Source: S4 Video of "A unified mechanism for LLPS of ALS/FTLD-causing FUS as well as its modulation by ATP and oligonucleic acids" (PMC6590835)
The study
The authors work in vitro, without cells, with purified, tag-free recombinant FUS (526 residues, an RNA-binding protein) and pieces of it. They use NMR and differential interference contrast (DIC) microscopy to study liquid-liquid phase separation, and test ATP, AMP, adenosine, one RNA and two single-stranded DNAs at a series of doses.

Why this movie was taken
It is one of a set of DIC movies of full-length FUS alone or with a nucleic acid at a given molar ratio. Here FUS (20 µM) is mixed 1:1 with TssDNA, a 24-mer telomeric single-stranded DNA, (TTAGGG)4, in 5 mM sodium phosphate, pH 6.0, with 1 mM MgCl2, at 25 °C. The caption calls the round objects liquid droplets. Single grey-scale panel with black bars at the sides; there is no fluorescent label, so contrast comes from DIC optics only. No clock or scale bar is visible in the frames supplied, and the frame interval and time since mixing are not stated.

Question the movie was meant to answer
What are the number, size and behaviour of FUS droplets when this DNA is present at this ratio?

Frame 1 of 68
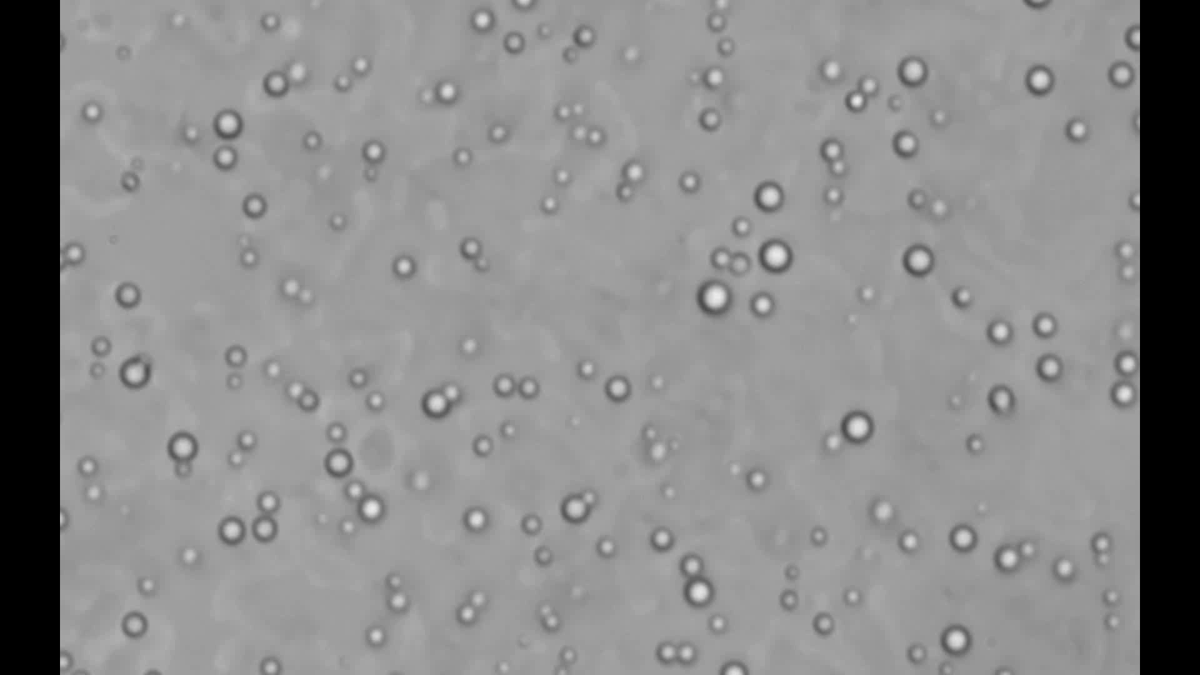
The system is a two-component condensate: purified FUS and a 24-base telomeric DNA have demixed from buffer into protein-rich droplets. FUS joins a disordered, tyrosine-rich prion-like N-terminus to arginine-rich RGG segments, an RRM and a zinc finger. From other work, tyrosine-arginine contacts between chains, many and weak, help drive its phase separation [PMC5927716]. The DNA brings about two dozen phosphates plus bases that can engage arginines and the folded domains, so one strand could bridge several FUS molecules; this sequence is reported to fold as a G-quadruplex and to enhance FUS condensation at 1:1, whereas excess nucleic acid saturates the binding sites and dissolves it [PMC11346406]. This movie probes the 1:1 point on that dose curve.

Phase separation is already well under way, with about 150 droplets scattered across the field. The study's companion movies show only about ten droplets for FUS alone and about as few, mostly tiny, at one FUS to five DNA, so equimolar DNA probably promotes condensation here, although fields and focus differ. Their smooth, circular outlines fit a liquid shaped by surface tension, and DIC contrast shows that they differ from the buffer in refractive index. It cannot show how much DNA is inside. The wide range of sizes probably reflects uneven growth or earlier fusion. Many droplets sit in pairs yet keep separate outlines; some may lie at different depths, so only later frames can show whether they fuse, drift or stay apart.

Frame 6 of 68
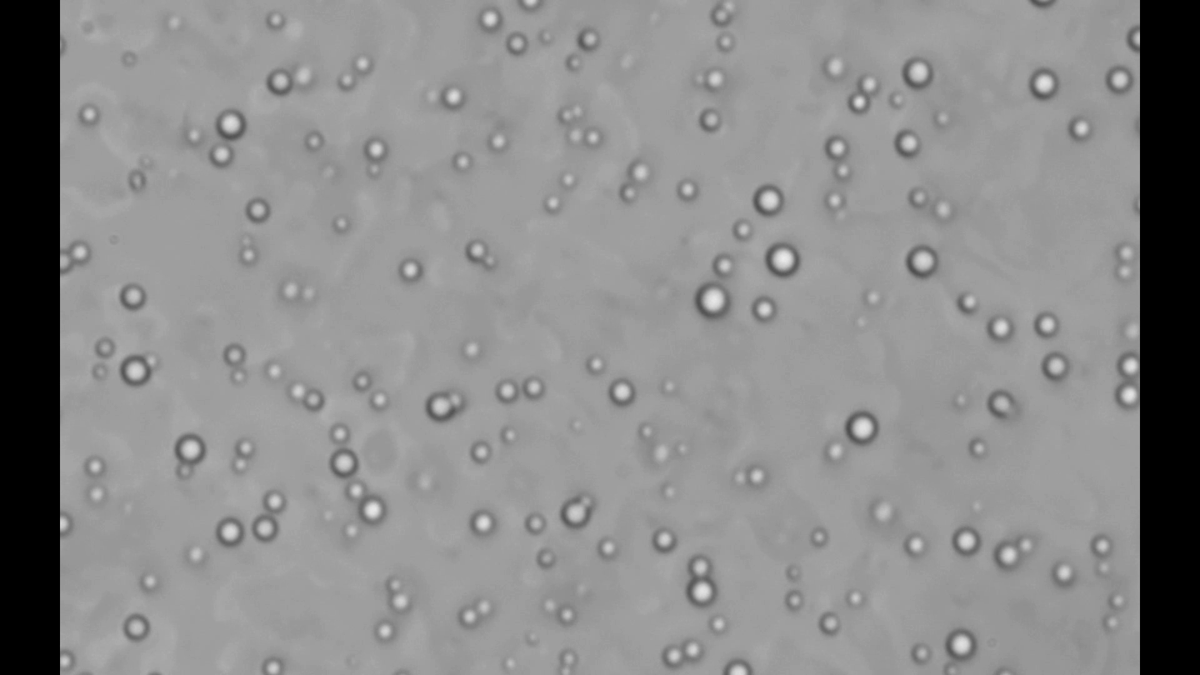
The condensate population is nearly steady: FUS-DNA droplets jostle as a suspension, and few are lost over these frames. Neighbours shift by different small amounts in different directions on top of a slight shared drift, as expected for Brownian motion. One pair in the lower middle has moved apart, so at least those two droplets were not stuck together; probably they had only overlapped at different depths.

The clearest loss is a small droplet lying between a neighbour of its own size and one of the largest droplets. It fades abruptly by the next frame and soon leaves no trace, while both neighbours remain. Coalescence into any visible neighbour is unlikely. Taking up its volume should widen the small neighbour by about a quarter or the large one by about 8%, yet neither widens by that much. Nor does either centre jump toward the lost droplet; the large one moves slightly away. Escape from the focal plane is the likelier reading, although so abrupt a loss leaves the cause open.

Several other close or overlapping pairs keep separate outlines, so apparent contact alone is not enough for merger here. There is no general dissolution at this DNA ratio so far.

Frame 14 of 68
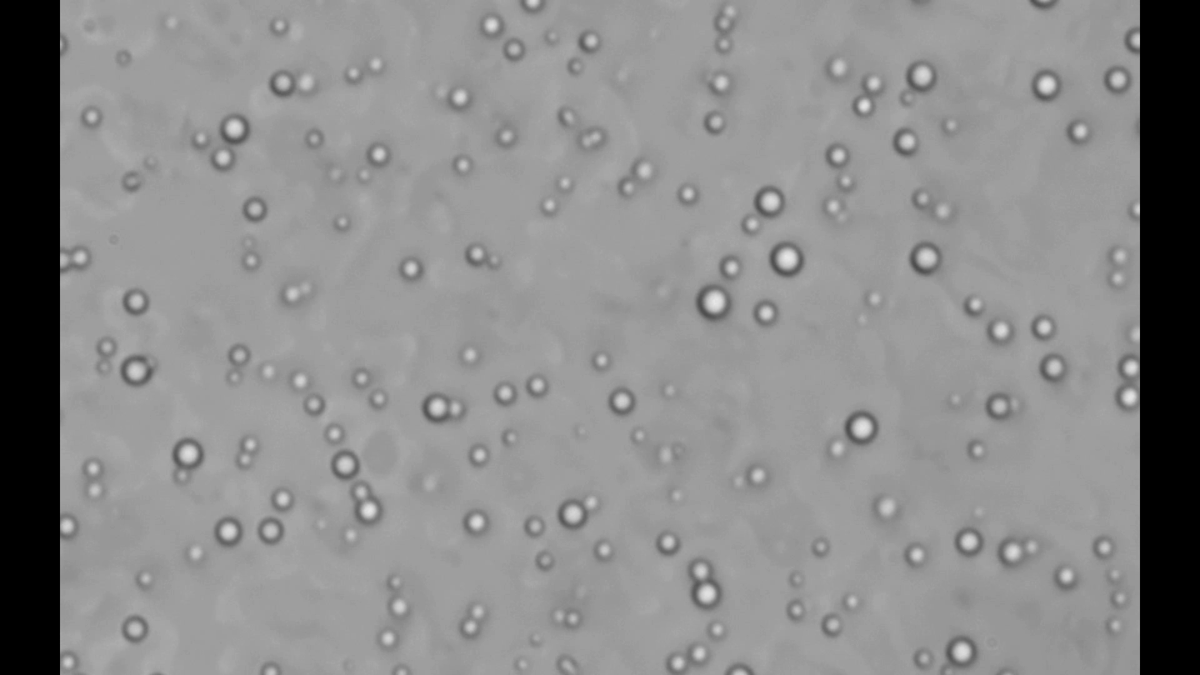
The FUS-DNA droplets remain a stable suspension, with thermal motion reshuffling neighbours and no clear fusion over these frames. A small droplet that overlapped the rim of a large one below and left of centre has slid outward until the two outlines only just touch, so that pair was not irreversibly joined; it probably overlapped at different depths or touched only briefly. The companion of another large droplet left of centre moves partway around its rim but still overlaps it. Other small droplets have moved the opposite way: two pairs in the upper and middle left now overlap, but each still shows two centres, so merger is not established.

Many small droplets shift more than the largest ones, as expected if viscous drag rises with radius, although the largest also wander measurably. The large droplets may also have settled near the glass, which would add drag.

The large droplets do not visibly grow, nor do the small ones shrink as a group, so there is no sign of ripening or DNA-driven dissolution on this short timescale.

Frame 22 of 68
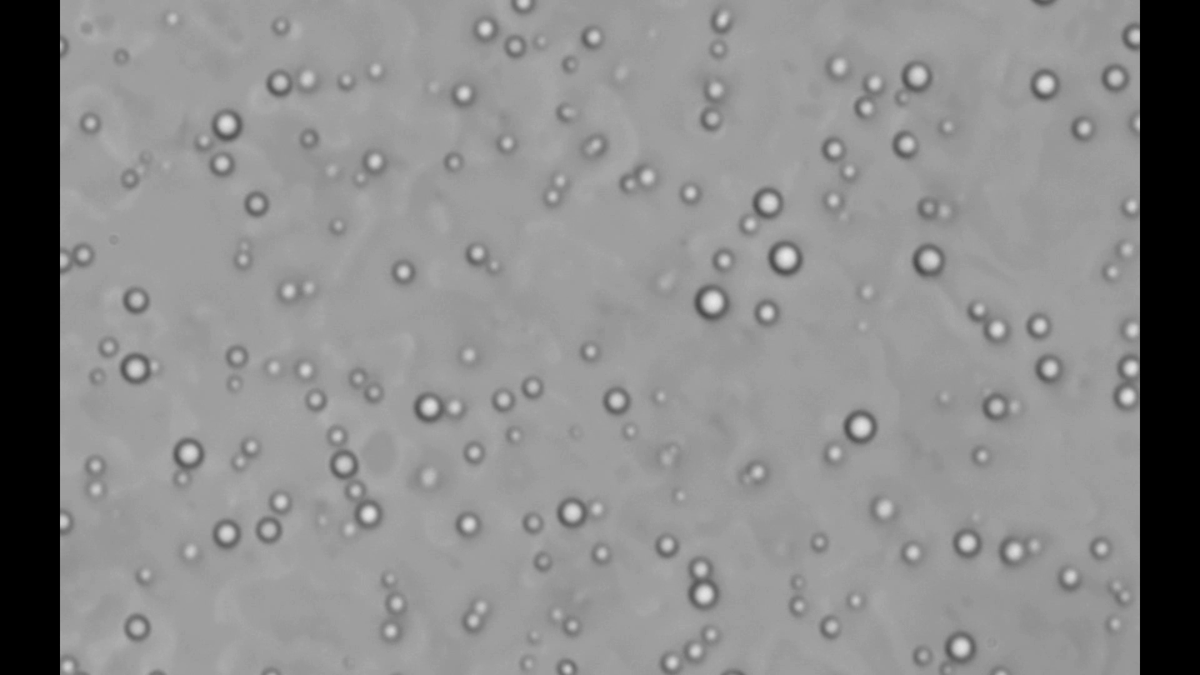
The FUS-DNA droplets still mix by thermal motion without a clear merger, and this interval settles one open case. The middle-left pair that overlapped earlier has drawn apart into two intact droplets, so it had not fused. A small droplet has also gradually cleared the rim of a large one below that pair. The upper pair has gone the other way: it now looks like one elongated body. That could be the start of fusion or tighter overlap in projection; a low-viscosity liquid this small should round up quickly once joined.

Other neighbours have closed in, including two small droplets near the right edge, while a large-small pair low in the centre stays side by side. Close approach therefore still does not ensure coalescence. Droplets may pass at different depths, or charged surfaces carrying FUS and DNA may slow contact, though DIC cannot test this.

A blurred droplet left of centre becomes more distinct, consistent with movement through focus rather than growth. The population shows no obvious dissolution or coarsening.

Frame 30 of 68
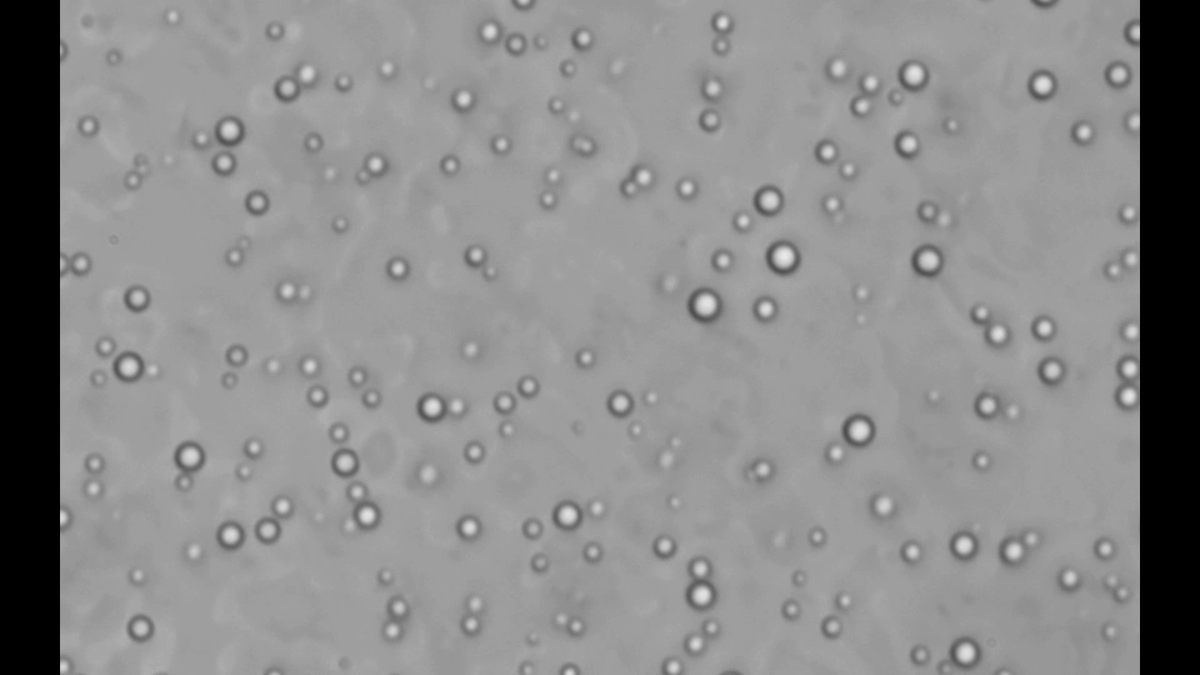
The FUS-DNA droplets still pass one another without merging, and the upper pair flagged earlier as a possible fusion now argues against it. Its elongated outline shortens until the two look like one round body, but by this frame two centres reappear, along a differently tilted axis. A fused liquid should not split again unaided, so the elongation was most likely overlap of two droplets circling past each other at different depths.

Other neighbours are also reshuffled by Brownian motion: a small pair left of the lower centre has separated, as has the small companion of a large droplet at lower right, while two droplets at upper left have come into apparent contact. The large-small pair low in the centre remains together; weak adhesion or slow shared motion could explain this.

Big droplets keep their size and small ones persist, so dissolution and coarsening remain undetectable. Low encounter frequency may limit fusion, though a surface barrier is still possible.

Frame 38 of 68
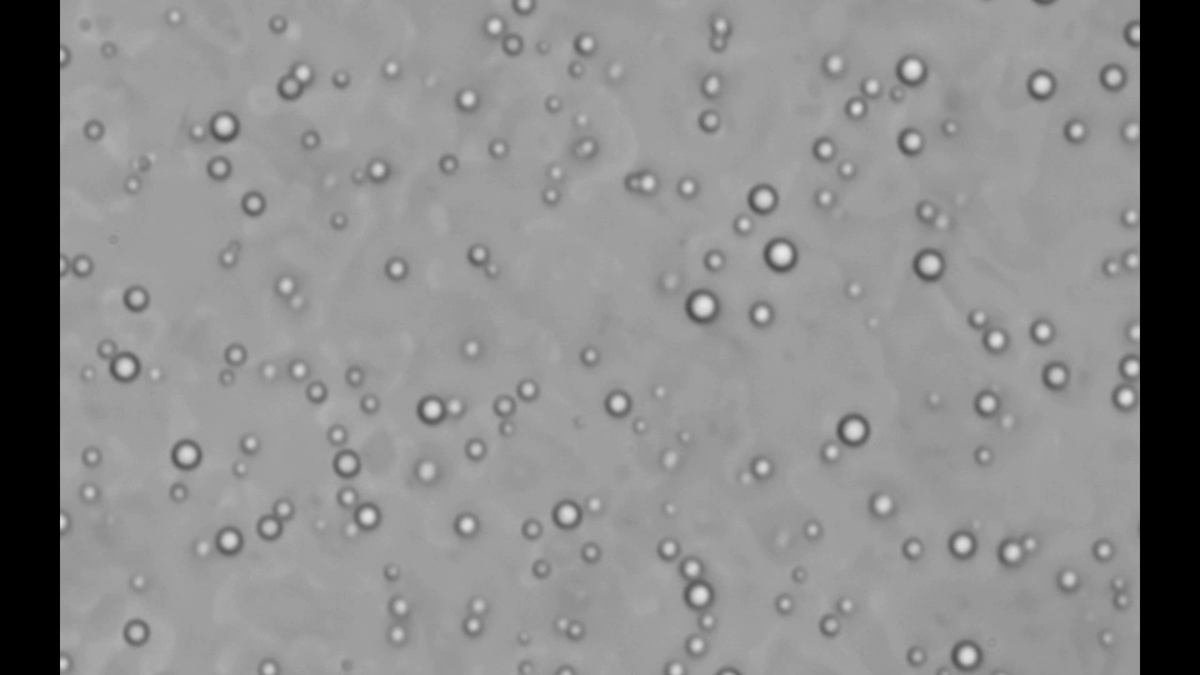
The FUS-DNA droplets keep rearranging around one another without merging, and the lasting pairs now reveal more about contact. Low in the centre, the small droplet beside a large one turns slightly around its rim, by about a dozen degrees, at nearly constant spacing, and both stay round. A growing liquid neck is therefore unlikely, because it would draw the centres together. Constant spacing with slow turning would fit weak, mobile adhesion or a stuck doublet tumbling as one body; round droplets cannot show which. Two overlapping droplets above the centre also turn from a tilted to a level arrangement, yet keep two centres.

Brownian encounters run both ways. The small pair near the top centre draws into apparent contact, while the companions of several other droplets, including the large one at lower left, drift clear.

Large droplets do not visibly grow, and small ones persist, so neither dissolution nor ripening is detectable. So many apparent contacts without fusion make a surface barrier, perhaps electrostatic, worth considering, but separation in depth could still explain most of them.

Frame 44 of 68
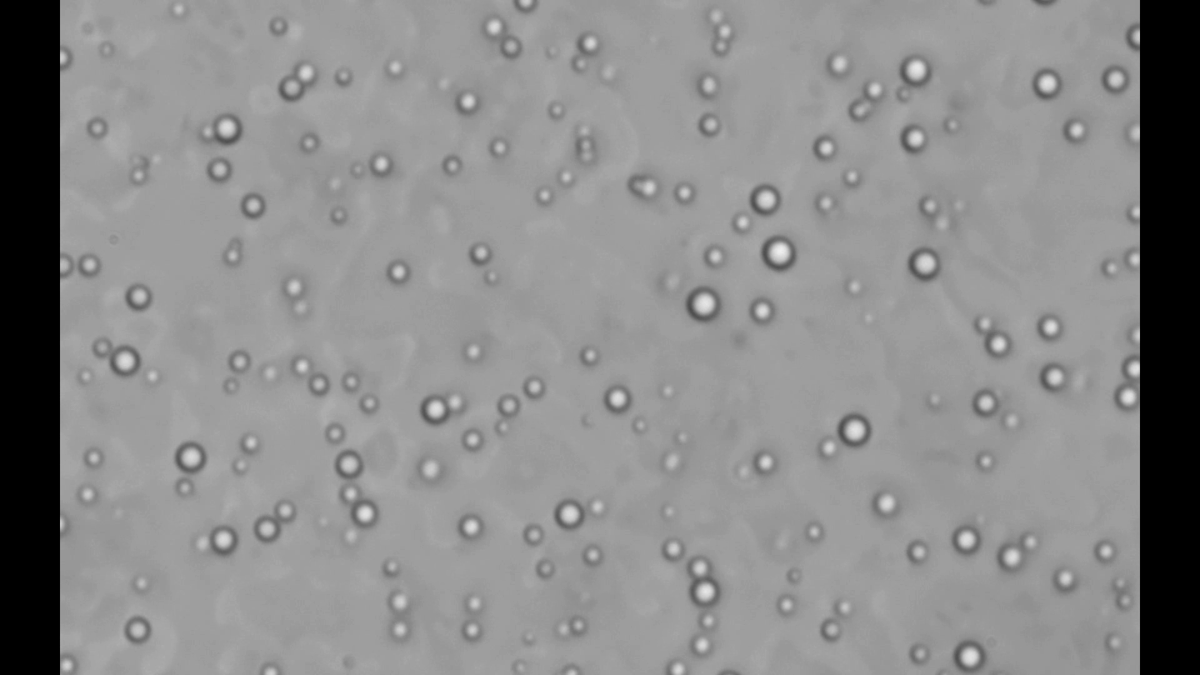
The FUS-DNA droplets remain a mixing suspension with no clear merger, and this interval strengthens the case that many apparent contacts are droplets at different depths. At upper right, the lower member of a small pair looks like one round body, then elongates and resolves into two centres. Near the top centre, a two-droplet cluster likewise opens into three. A relaxed liquid droplet should not divide unaided, so each probably hid a second droplet in projection. The upper pair once suspected of fusing has turned upright and opened into two clear centres, while a third droplet closes in above it. The other overlapping pair, left of the large central droplets, stays nearly level with two centres.

Elsewhere Brownian motion works both ways: a stacked pair below the lower centre separates, whereas small droplets approach two large ones at left.

Projection therefore explains some failed fusions without a charged surface barrier, though it does not exclude one. Large droplets keep their size and small ones persist, so neither ripening nor DNA-driven dissolution is detectable.

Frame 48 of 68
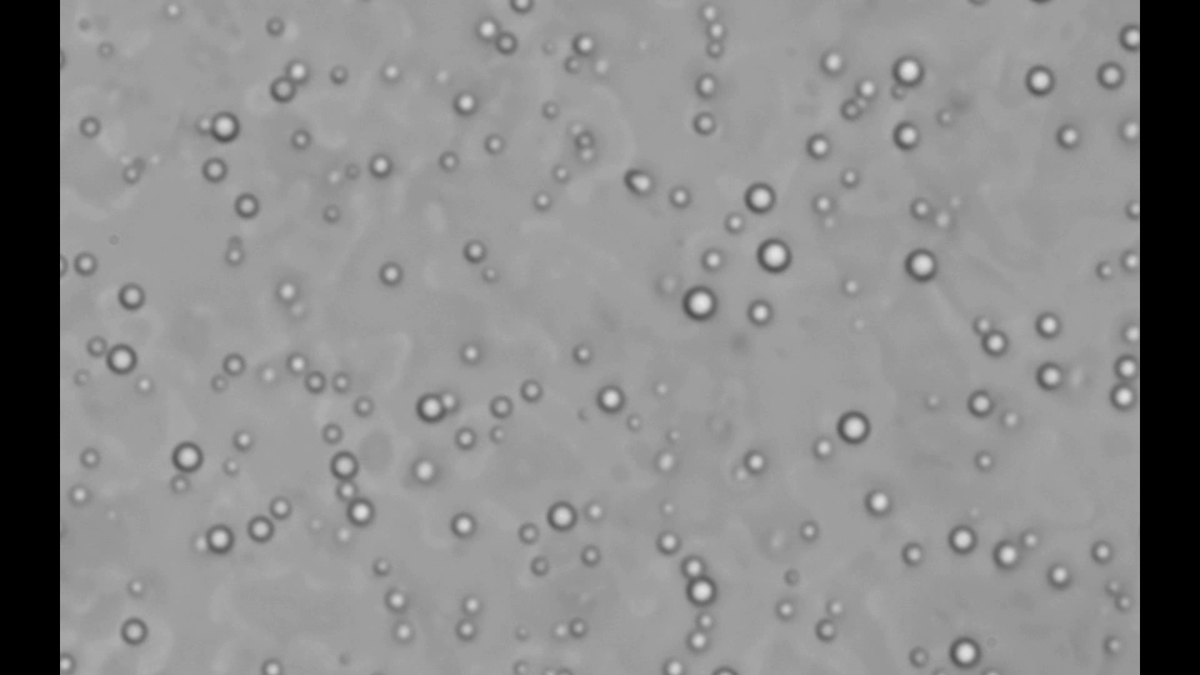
The FUS-DNA droplets still diffuse as separate bodies, and two more changes favour projection over fusion or division. At upper right, the small pair that had just resolved opens further into two round droplets. Right of the central large droplets, a faint companion appears below what had looked like a single small droplet, most simply by sliding out from beneath it or drifting into focus.

One contact remains open: the level, overlapping pair left of the large central droplets tilts and shortens into a compact oval, with its second centre now hard to see. This could be early fusion, but the earlier pair that looked just like this later separated, so only lasting rounding into one larger droplet would decide it.

The large-small pair low in the centre stays together and tilts slightly, again fitting weak, mobile adhesion or slow passing at different depths. Large droplets keep their size and small ones persist, so the condensed phase shows no detectable ripening or dissolution at this ratio.

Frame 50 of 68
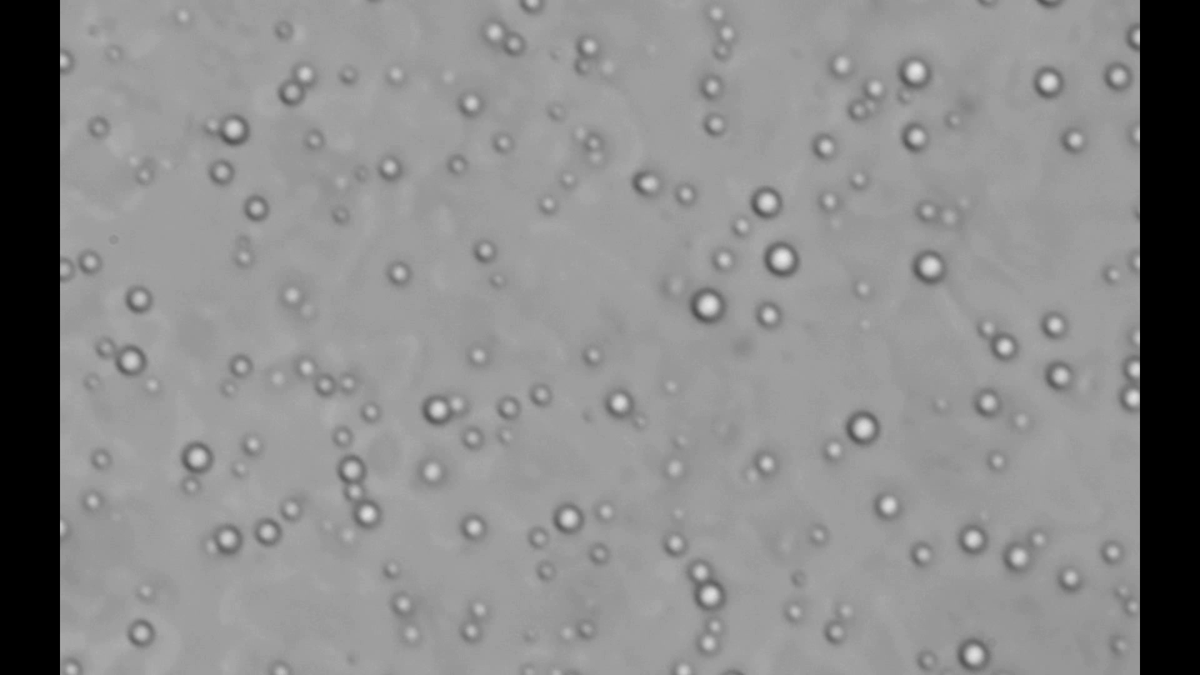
The FUS-DNA droplets remain separate, and the compact oval left of the large central droplets is still unmerged: it swings back toward level and stays elongated. A joined, low-viscosity liquid should have begun rounding up, so two droplets overlapping at different depths remains the better reading, although slow, viscous fusion is not excluded.

Nearly all droplets, large and small, shift together by a similar amount, and faint background texture moves with them. This is probably the sample or stage moving rather than diffusion. On top of it, small droplets scatter slightly more than the largest, as Brownian motion predicts; the small companion of a mid-sized droplet below centre draws closer to its rim but keeps its own outline.

The large-small pair low in the centre is unchanged, so its association persists. Contrast softens slightly across the field without droplets shrinking, which points to a small focus change rather than dissolution.

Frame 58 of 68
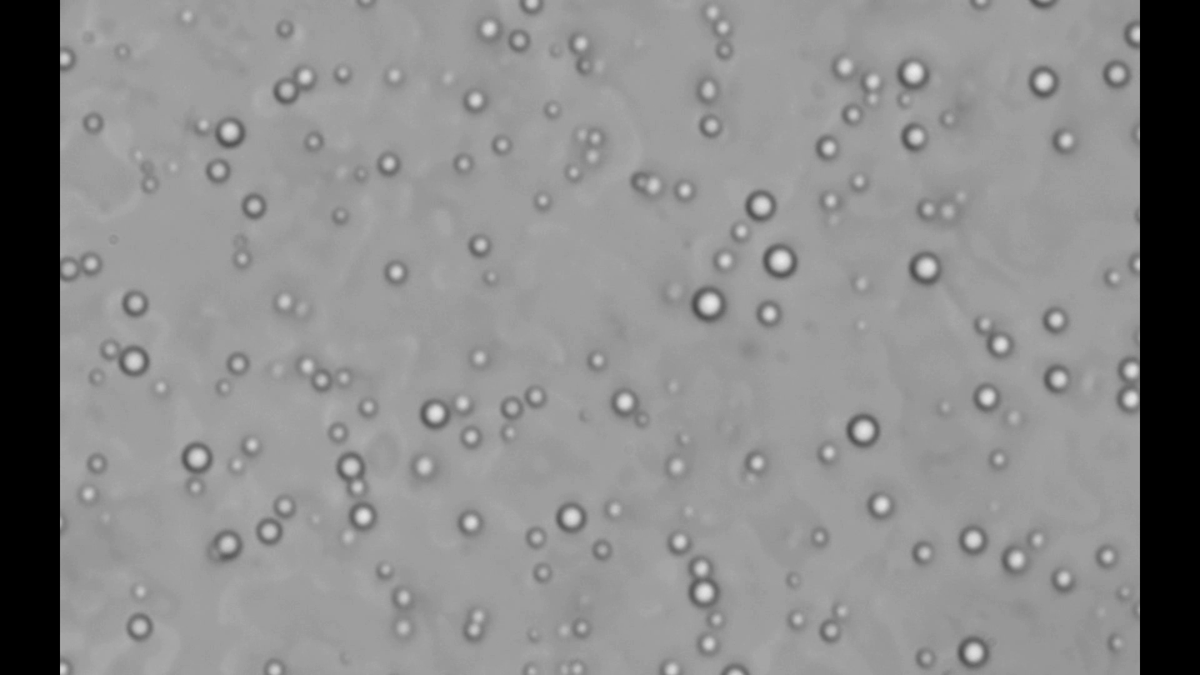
The FUS-DNA droplets keep diffusing as separate bodies, and the compact oval left of the large central droplets turns out not to be a fusion. It lengthens step by step until two centres reappear, one small and dark-rimmed, the other brighter. That difference in contrast suggests two droplets at different depths, since a joined liquid should round up rather than part.

Brownian motion also opens other close pairs: two droplets near the top, left of centre, now have a clear gap, as does the small companion of a large droplet left of the lower centre. Elsewhere a small droplet slides under the rim of a large one at lower left, and a small pair in the lower middle draws into overlap, both still with separate outlines. The persistent large-small pair low in the centre turns more upright without merging, again fitting mobile adhesion or slow passing.

Contrast sharpens again, supporting the earlier focus explanation. Large droplets do not visibly grow and small ones persist, so ripening and dissolution remain undetectable.

